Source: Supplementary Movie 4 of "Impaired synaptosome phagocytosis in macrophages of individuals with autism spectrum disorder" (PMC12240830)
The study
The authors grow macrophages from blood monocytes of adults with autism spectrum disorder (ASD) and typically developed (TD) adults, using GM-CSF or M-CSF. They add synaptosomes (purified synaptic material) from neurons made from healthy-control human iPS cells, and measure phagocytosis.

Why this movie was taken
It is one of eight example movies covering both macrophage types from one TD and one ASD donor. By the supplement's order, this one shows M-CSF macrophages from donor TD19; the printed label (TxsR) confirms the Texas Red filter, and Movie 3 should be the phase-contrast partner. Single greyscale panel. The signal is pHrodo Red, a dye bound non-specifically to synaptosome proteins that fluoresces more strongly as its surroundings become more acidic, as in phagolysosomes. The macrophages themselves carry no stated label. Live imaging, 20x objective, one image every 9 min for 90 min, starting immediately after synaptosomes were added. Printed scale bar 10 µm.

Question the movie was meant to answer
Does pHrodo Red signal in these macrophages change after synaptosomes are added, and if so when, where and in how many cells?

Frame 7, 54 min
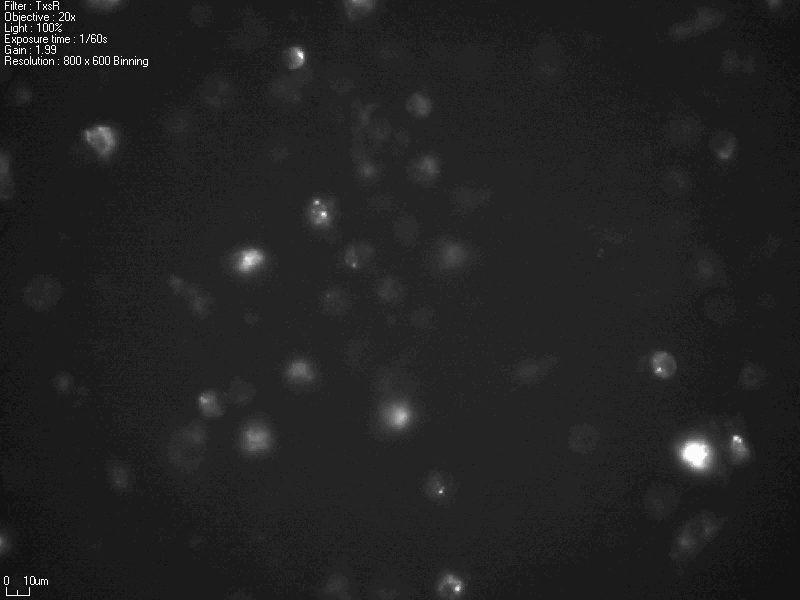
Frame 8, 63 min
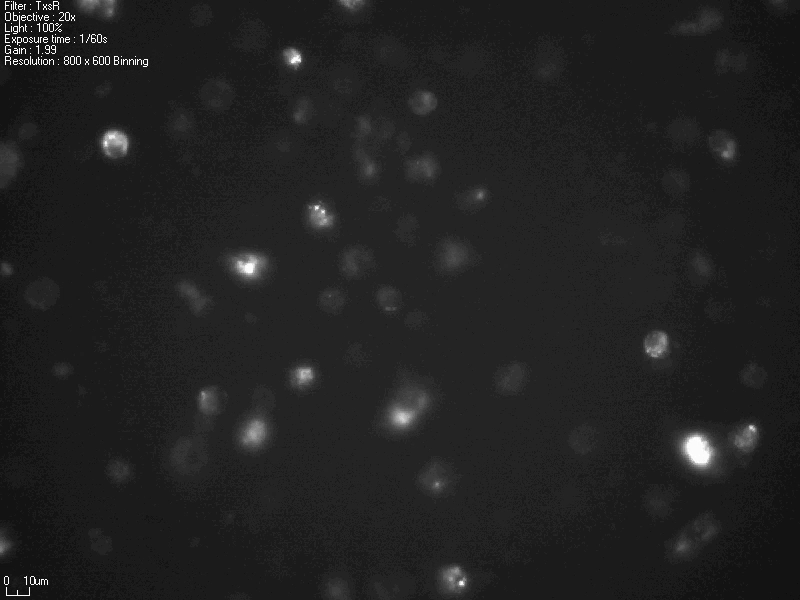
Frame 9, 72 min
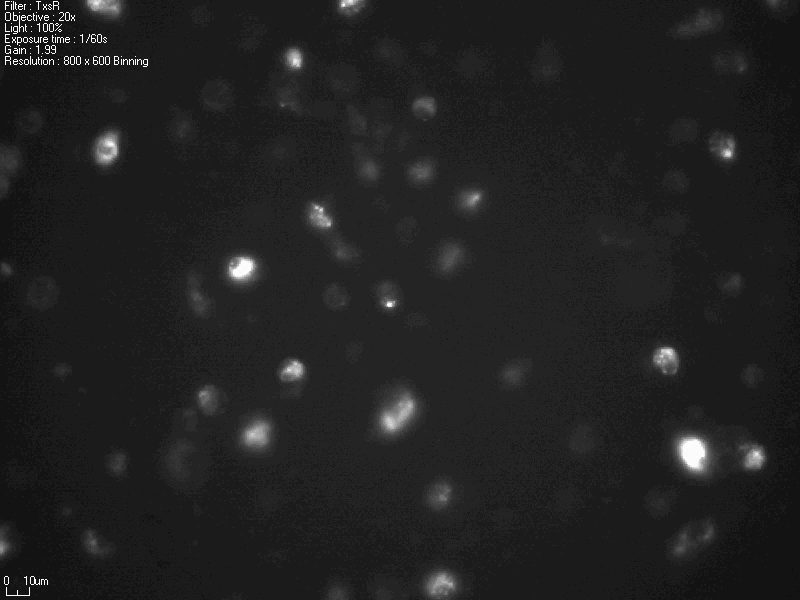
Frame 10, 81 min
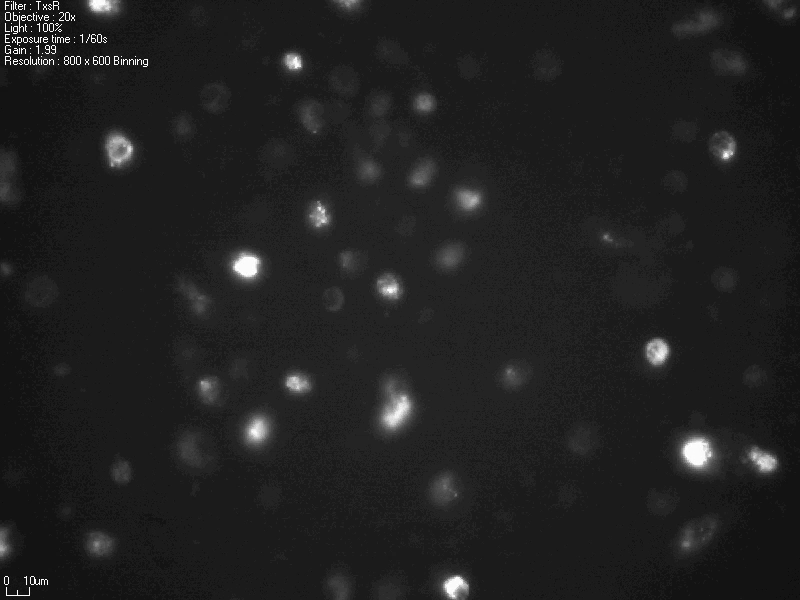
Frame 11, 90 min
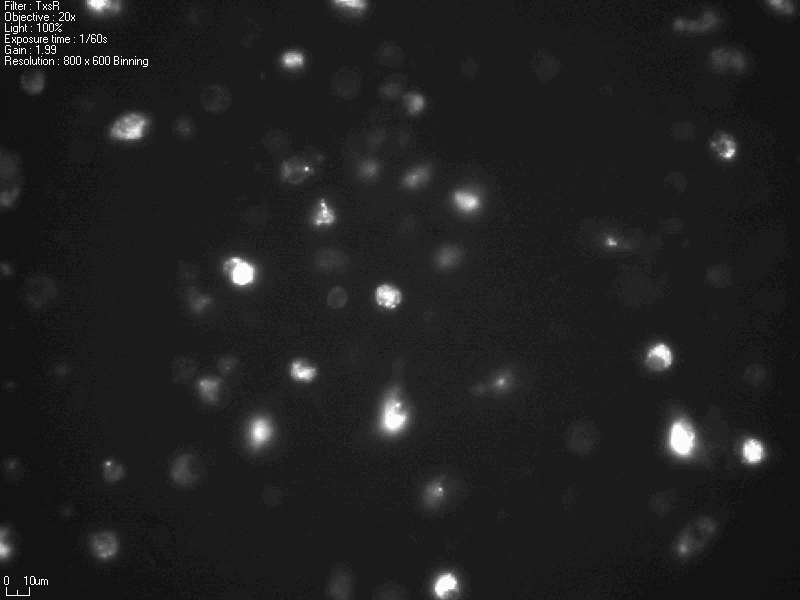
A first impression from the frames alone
A marginal acidic site precedes abrupt filling of a late-starting macrophage. Seen: at 63 min this dim cell holds small spots in a short row along one margin. At 72 min it has one intense focus at that margin. By 81 min granular signal fills most of the cell, and it stays filled at 90 min. Established: pHrodo brightens in acidic surroundings, and maturing phagosomes often move toward the perinuclear lysosomes. Inference: one edge may act as a local uptake and acidification site, after which uptake or acidification accelerates, by priming or by synchronous maturation of vesicles already inside. Rotation or a focus change between frames could mimic part of this. The step is sharper than the slow rise of the cell left of centre.

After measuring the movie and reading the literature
A spot at one edge, then filling
One macrophage lights up first as a few acidic spots at one edge and then, over 27 minutes, across its whole body; a few other cells look similar, most cells with a first spot do not fill this way, and nothing in the film shows that the spot causes the filling.

The mechanism cannot be tested in these films. pHrodo reports acidity and not entry, frames are 9 min apart, and there is no second label, z-stack or inhibitor. What follows is description and association.

One macrophage behaves as described. From 27 to 54 min it is a dim, even disc. At 63 min two or three weak spots sit in a row three quarters of the way to its lower edge. At 72 min they have become one clipped focus on the same side, while the upper half is little brighter. At 81 min the whole body is bright, with the strongest cluster near the centre, and at 90 min it has gained another half. In phase contrast the round outline stays sharp, with the focus inside it. Rotation alone should not raise total light eightfold, though it could shift the focus from edge to centre.

The contrast with the bright cell to the left fails: that cell rose sevenfold in 27 min at its own start, the target eightfold. The left cell looks gradual because it started earlier and is clipped for much of the film. The target is still faster than most, about 6th of 25 tracked cells.

By eye, about 4 of 18 late starters in sham-treated macrophages of another donor and 1 of 8 in ASD macrophages show a spot and then a filled body, while other late starters brighten with no visible spot. The non-targeting siRNA and GM-CSF movies give no clear case.

Counted over five movies, dim cells with a focus doubled their body signal within 18 min in 22 of 89 cases, against 7 of 234 without. Against reading much into this, 67 of 89 did not double, only the main movie is significant alone, brightness is a confounder, and the test was widened after a first version missed the index cell. An early spot is at most a weak sign that loading has begun.

The simplest account is that the first cargo vesicles turn acidic near the edge and gather toward the centre while more are taken up or acidified. Tracked single phagosomes in macrophages move slowly, then centripetally, and acidify faster when they do (PMC9512794). Ongoing engulfment can bias where a macrophage engulfs next (PMC13117700), which this film cannot test. The authors say they cannot separate endocytosis from phagocytosis.

The paper reduces each recording to a 90 to 0 min ratio and shows no intermediate times in the figures examined. The observation is real and undescribed in the passages read, but of a known kind; what is new is only this example with synaptosome cargo.

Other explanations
1. The edge spot is a local entry site that primes the rest of the cell (first reader), about 0.07. The test for cause cannot be run; only association was measured. For: over five movies, dim cells with a focus at least doubled their body signal in 18 min in 22 of 89, against 7 of 234 without. By brightness band: 4/29 v 4/212, 6/16 v 1/13, 12/44 v 2/9 (rank tests on fold change p=0.0007, 0.04, 0.09). Against: 67 of 89 focused cells did not double; only the main movie is significant alone (10/21 v 4/52, Fisher p=0.0003), the other four are not (p 0.055 to 0.17); brightness is a confounder; a cell may appear in both groups; the main count includes the index cell; the test was widened after an earlier version missed that cell, so it is post hoc.
2. Synchronous maturation of vesicles already inside, about 0.12. For: a dim diffuse body signal exists from 27 min. Nothing in the movie separates it from new uptake.
3. Rotation or focus change, about 0.07. For: round cell, 20x widefield. Against: rotation alone should not raise integrated light 8-fold, and the outline stays sharp. Rotation may explain the edge-to-centre shift.
4. Transfer from the neighbour below right, close to or touching the cell at frames 8-9, below 0.04. Against: that neighbour is dim in pHrodo.

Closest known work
Nearest, opened in passages: PMC9512794: single pHrodo-labelled phagosomes in macrophages move slowly, then centripetally, and faster ones fuse with lysosomes and acidify sooner. Same: edge first, then bright near the centre, sigmoidal rise. Differs: tracked 1 µm particles with a reference dye. Left as new: only an example with synaptosome cargo in a human monocyte-derived macrophage, at whole-cell resolution.
PMC13117700 (opened, passages): ongoing phagocytosis polarises the macrophage and biases where it engulfs next; closest to the "local site" idea; opsonised microneedles, no acidity readout described in the passages read.
PMC12274743 (opened, passages): live pHrodo-synaptosome uptake in microglia; same cargo and dye, no edge-then-fill account in the passages read.
PMC8304827 (opened, passages): pHrodo-synaptosome uptake in microglia over 24 h as a fraction of cells.
PMC5719076 (abstract only): phagosome transport to the nucleus depends on size.
PMC4912690 (abstract only): engulfment primes fly macrophage inflammatory responses; a different priming.

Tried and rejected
Backward tracking gave many wrong links, so its folds are only a guide. A first run failed on a software argument. The first focus-versus-filling test was contaminated by the printed caption. The cleaned version gave 13/68 v 6/232 but did not list the index cell, so it failed its positive control. The widened version recovers it (frame 8, body median 3.75-fold in 18 min) and gives 22/89 v 7/234; a looser focus threshold gives 23/150 v 3/196 and is again significant alone only in the main movie. "Sharper than the left cell" was tested and rejected (8.2- v 7.1-fold in 27 min); but the target is in the faster quarter of tracked cells, which counts against calling it average.

